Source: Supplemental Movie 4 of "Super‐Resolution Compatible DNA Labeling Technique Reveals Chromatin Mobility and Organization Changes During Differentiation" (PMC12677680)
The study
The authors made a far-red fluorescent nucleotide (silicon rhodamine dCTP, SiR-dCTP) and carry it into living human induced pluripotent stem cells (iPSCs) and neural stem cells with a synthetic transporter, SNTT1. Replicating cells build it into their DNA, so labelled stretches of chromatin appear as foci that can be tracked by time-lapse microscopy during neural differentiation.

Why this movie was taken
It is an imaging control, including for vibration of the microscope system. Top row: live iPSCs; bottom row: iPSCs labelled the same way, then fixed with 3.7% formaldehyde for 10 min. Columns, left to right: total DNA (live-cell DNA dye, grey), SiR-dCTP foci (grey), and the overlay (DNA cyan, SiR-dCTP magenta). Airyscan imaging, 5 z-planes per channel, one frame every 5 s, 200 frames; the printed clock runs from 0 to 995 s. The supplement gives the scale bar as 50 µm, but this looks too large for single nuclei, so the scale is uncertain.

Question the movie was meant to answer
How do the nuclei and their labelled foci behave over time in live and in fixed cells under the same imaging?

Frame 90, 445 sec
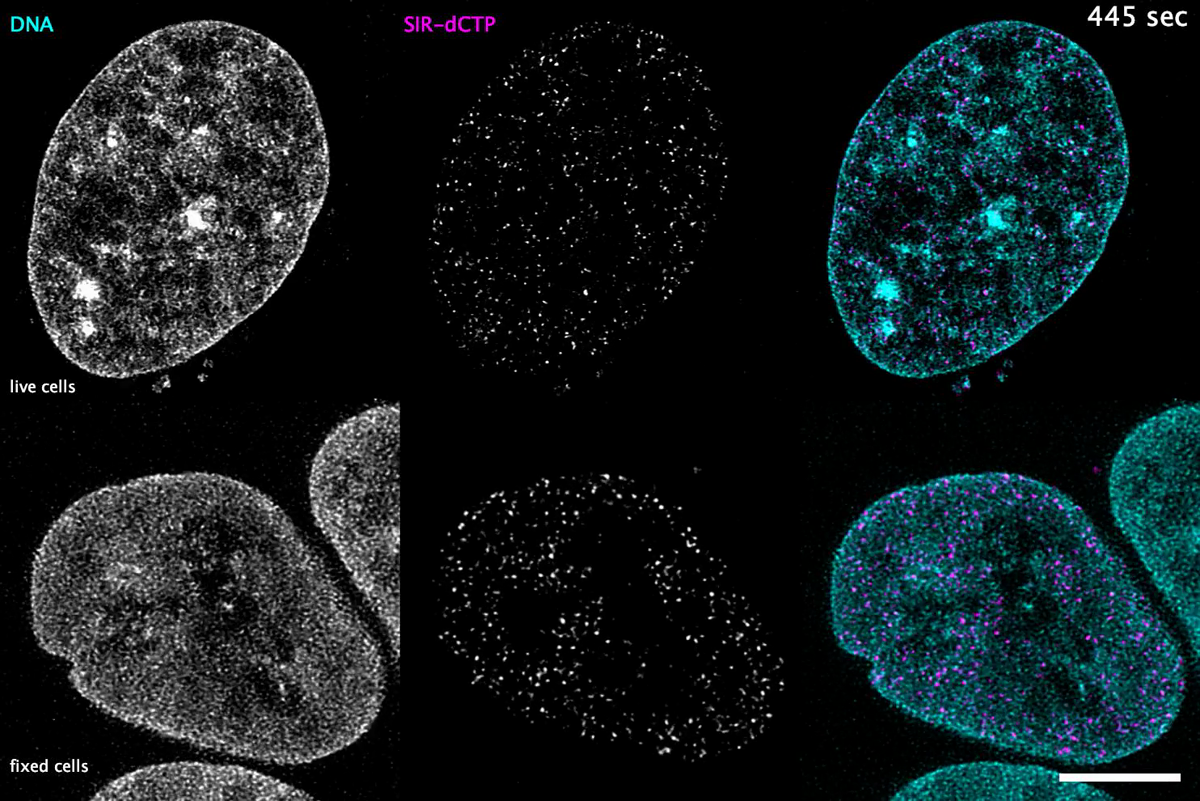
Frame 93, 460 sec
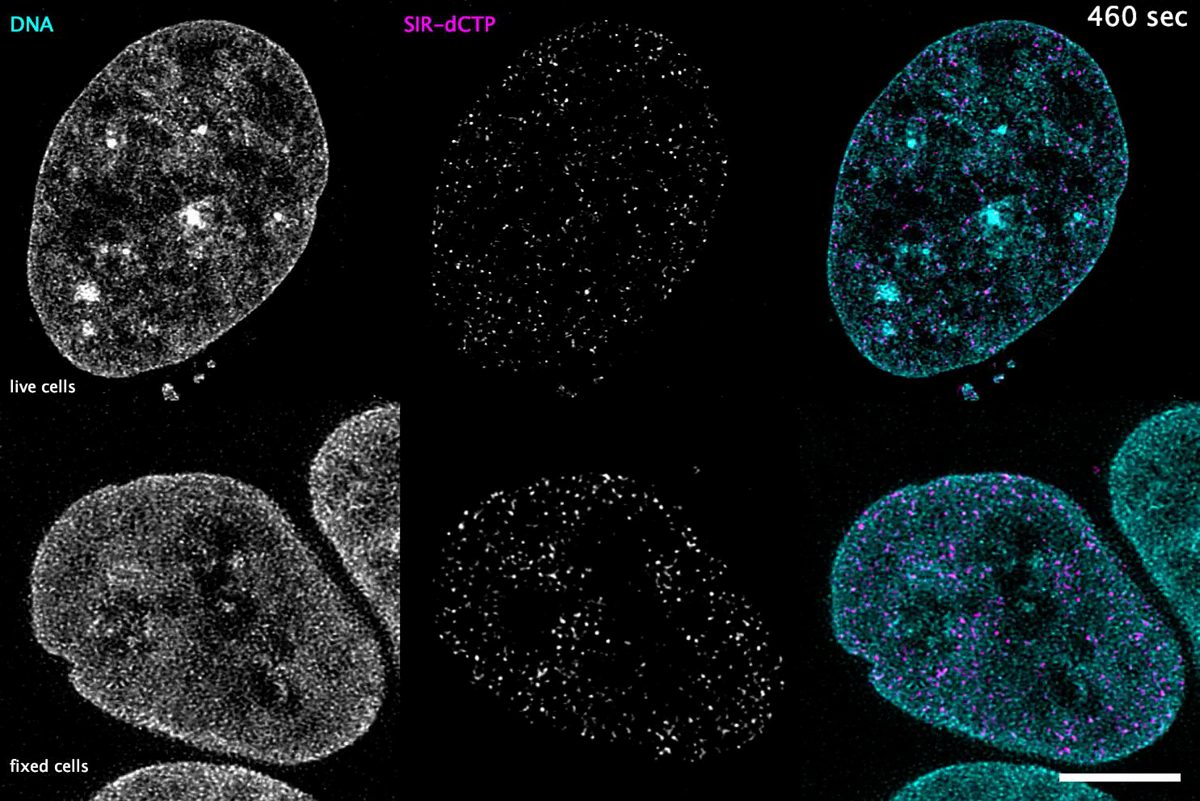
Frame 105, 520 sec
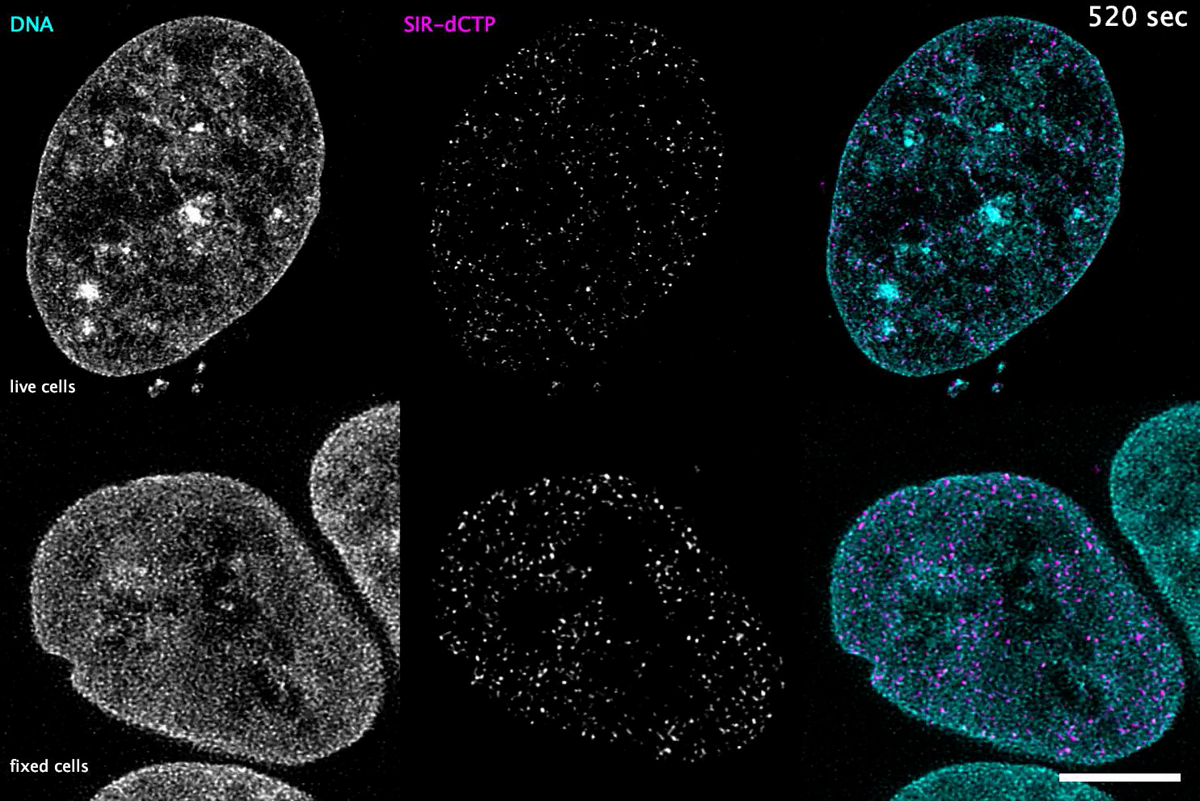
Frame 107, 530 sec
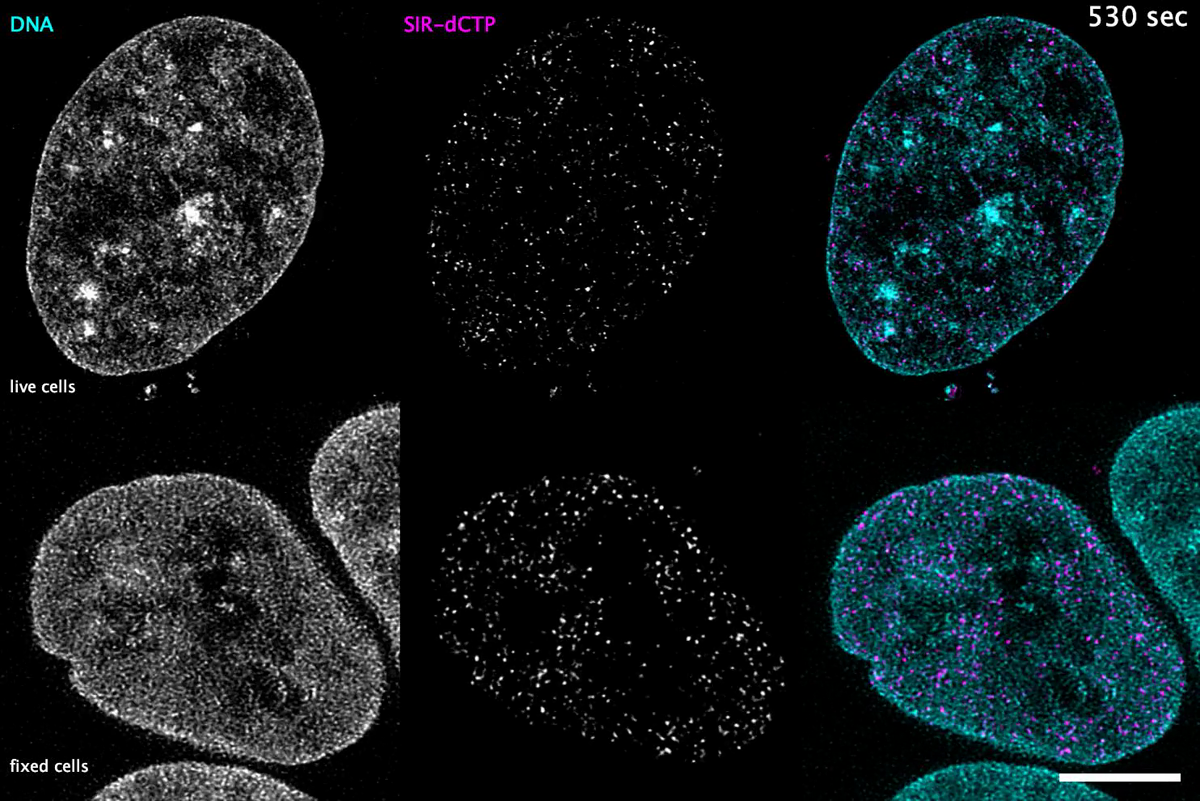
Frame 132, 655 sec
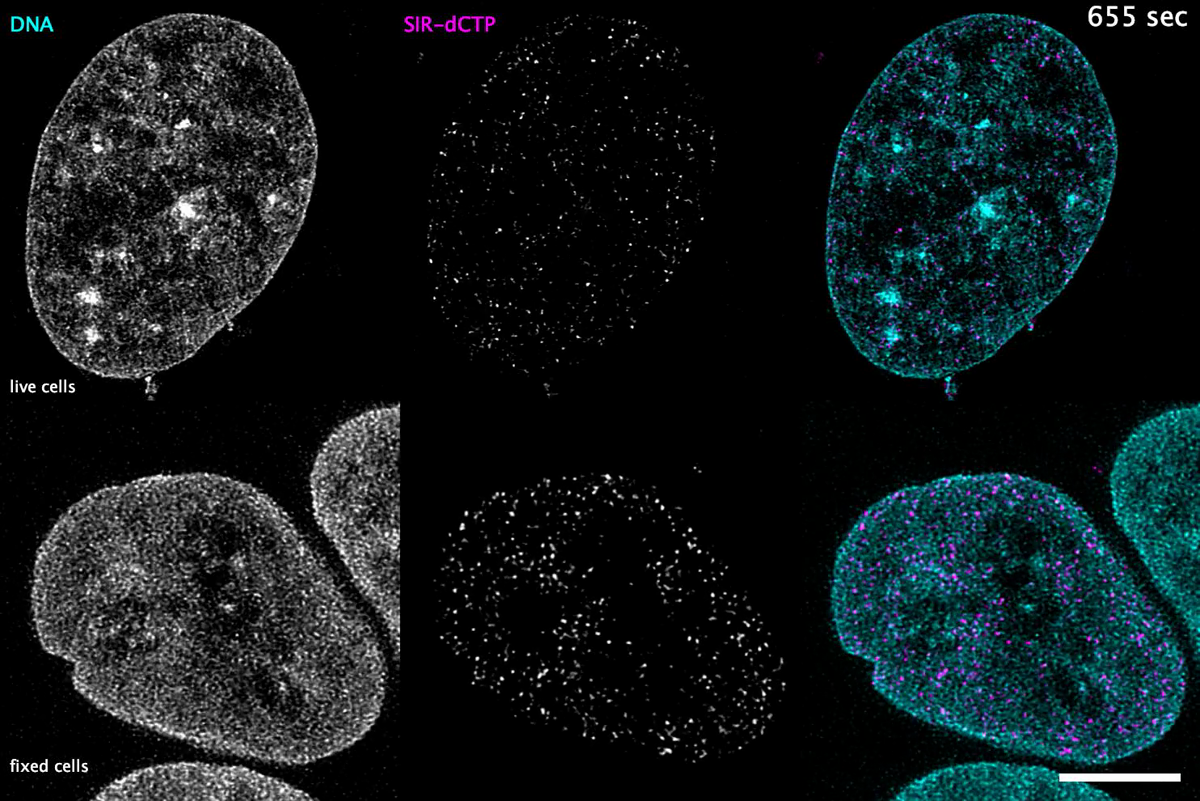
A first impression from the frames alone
Envelope dent stays in place in the cell while the nucleus turns past it. Seen: a shallow dent forms beside the right-hand clump by 445 s, lies level with or slightly above it around 480-590 s, and disappears for about two minutes. It then returns below the clump, which has climbed with the rotating nucleus. A fold in the lamina or a stiff chromatin site should have rotated with the clump. Inference: the load is outside the nucleus, such as a microtubule bundle, centrosome, actin cable or organelle, and the nucleus slides past it. The dent could then be a readout of local cytoskeletal force. Two unrelated pushes would look similar.

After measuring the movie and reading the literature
Nuclear dent moves; other dents stay put
The dent singled out in this stem-cell nucleus does not stay in place as claimed, but a different shallow hollow in the same nucleus, and a notch in a second stem-cell nucleus, do hold still while the nucleus turns past them.

The claim was that a dent on the right of a live iPSC nucleus keeps its place in the cell while the nucleus turns past, so the load must be outside.

For this dent the claim fails. The dent is real: the flank is convex for the first 80 frames, then concave in four bouts, at three thresholds, with fluctuations well above those of the fixed nucleus. The nucleus turns about 15.6 degrees after frame 90. But the first dent slides about 50 px along the envelope in 45 s, with about 1 degree of rotation, and then slips partly back. None of the three later bouts returns to its place. They sit at image angles of 13.9, 9.6 and 8.8 degrees, against -4.8 for the settled first dent, and at nuclear angles of 23.9, 22.4 and 23.5, against -4.9. With block bootstrap, their drift matches the rotation in the image frame and includes zero in the nuclear frame. That is the opposite of the claim, although this window holds only about 5 degrees of rotation and 27 scored frames.

The idea behind the claim does better elsewhere. A shallow concavity on the lower flank of the same nucleus keeps its image angle while its nuclear angle advances about 20 degrees per 100 frames, also in 17 particle-free frames. In Movie 2 the left notch of another iPSC keeps its image angle while that nucleus turns up to about 12 degrees: shift per degree of rotation -0.43, interval -0.80 to 0.23. The NSC notch in the same movie moves with its nucleus (0.78, 0.42 to 1.21), which shows that the measure can detect a nucleus-fixed notch. So 2 of 2 iPSC nuclei have such a concavity. Angles are measured about the moving nuclear centre, so they do not prove a fixed dish position.

What is seen is position; cause is untested. There is no lamin, tubulin, actin or centrosome label. Confinement by neighbours, a cytoskeletal contact or an organelle would look alike. A dye-positive haze shifts before the first dent but does not follow it.

The source paper notes nuclear shape change and removes it by registration; the text passages, Figures 2 and 4 and supplement text do not describe dents or rotation. Microtubule-driven transient local deformation is known (PMC13751303; PMC4490570). What may be new is a concavity the nucleus turns past. Live lamin with tubulin and actin markers, plus nocodazole, would test it.

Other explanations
1) One stationary outside load at the flank, nucleus slides past: about 5% for the named dent. For: same general flank. Against: checks. 
2) Nucleus-fixed weak site for the late bouts: about 40% for those three bouts. For: nuclear slope includes zero, lab slope does not. Against: small rotation range; cannot explain bout 1. 
3) A roving organelle or vesicle cluster: about 20%. For: faint dye haze moves from about 25 to 12 deg before the first dent; bright particles climb the lower flank. Against: the haze does not follow the dent to -5 deg; the Spearman 0.69 is over 61 autocorrelated frames. 
4) Artefact of drift, focus, brightness or segmentation: below 5%. Three thresholds agree and it is visible; frame 90 is brighter, but the dent lasts 30 frames. 
5) For the image-fixed concavities: confinement by neighbours or cell shape, so that the outline is held while contents turn, rather than a point load. Not separable here.

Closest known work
Nearest opened: PMC13751303 (passages read): transient, localised nuclear shape fluctuations driven by microtubules in cisplatin-treated cells, unwrapped into angle-time plots. Same: transient local deformation and similar plots. Differs: DNA damage; the passages read do not compare dent position with nuclear rotation. 
PMC4490570 (passages read): microtubule-driven envelope fluctuations in fission yeast. Differs: yeast, no lamins. 
PMC12174318 and PMC10076026: search abstracts only; microtubule-linked envelope invaginations. 
Left as possibly new: concavities that hold their image angle while an iPSC nucleus turns past, in 2 nuclei. My searches for nuclear rotation found no match, but that is a limited search.

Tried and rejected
First contour tracing contaminated by bright particles; replaced by larger opening and 5-frame median. Whole-outline tracing of the fixed nucleus merged with its neighbour; a clean sector was used. First registration script ran out of memory. A first Movie 2 notch run had an off-target first frame (154 deg, a neighbouring shallow concavity) and was repeated with a narrower window and an NSC control. Particles as the cause of the upper dents: passage and dents overlap only loosely. My earlier statement that Movie 2 rotation was unmeasured no longer holds.

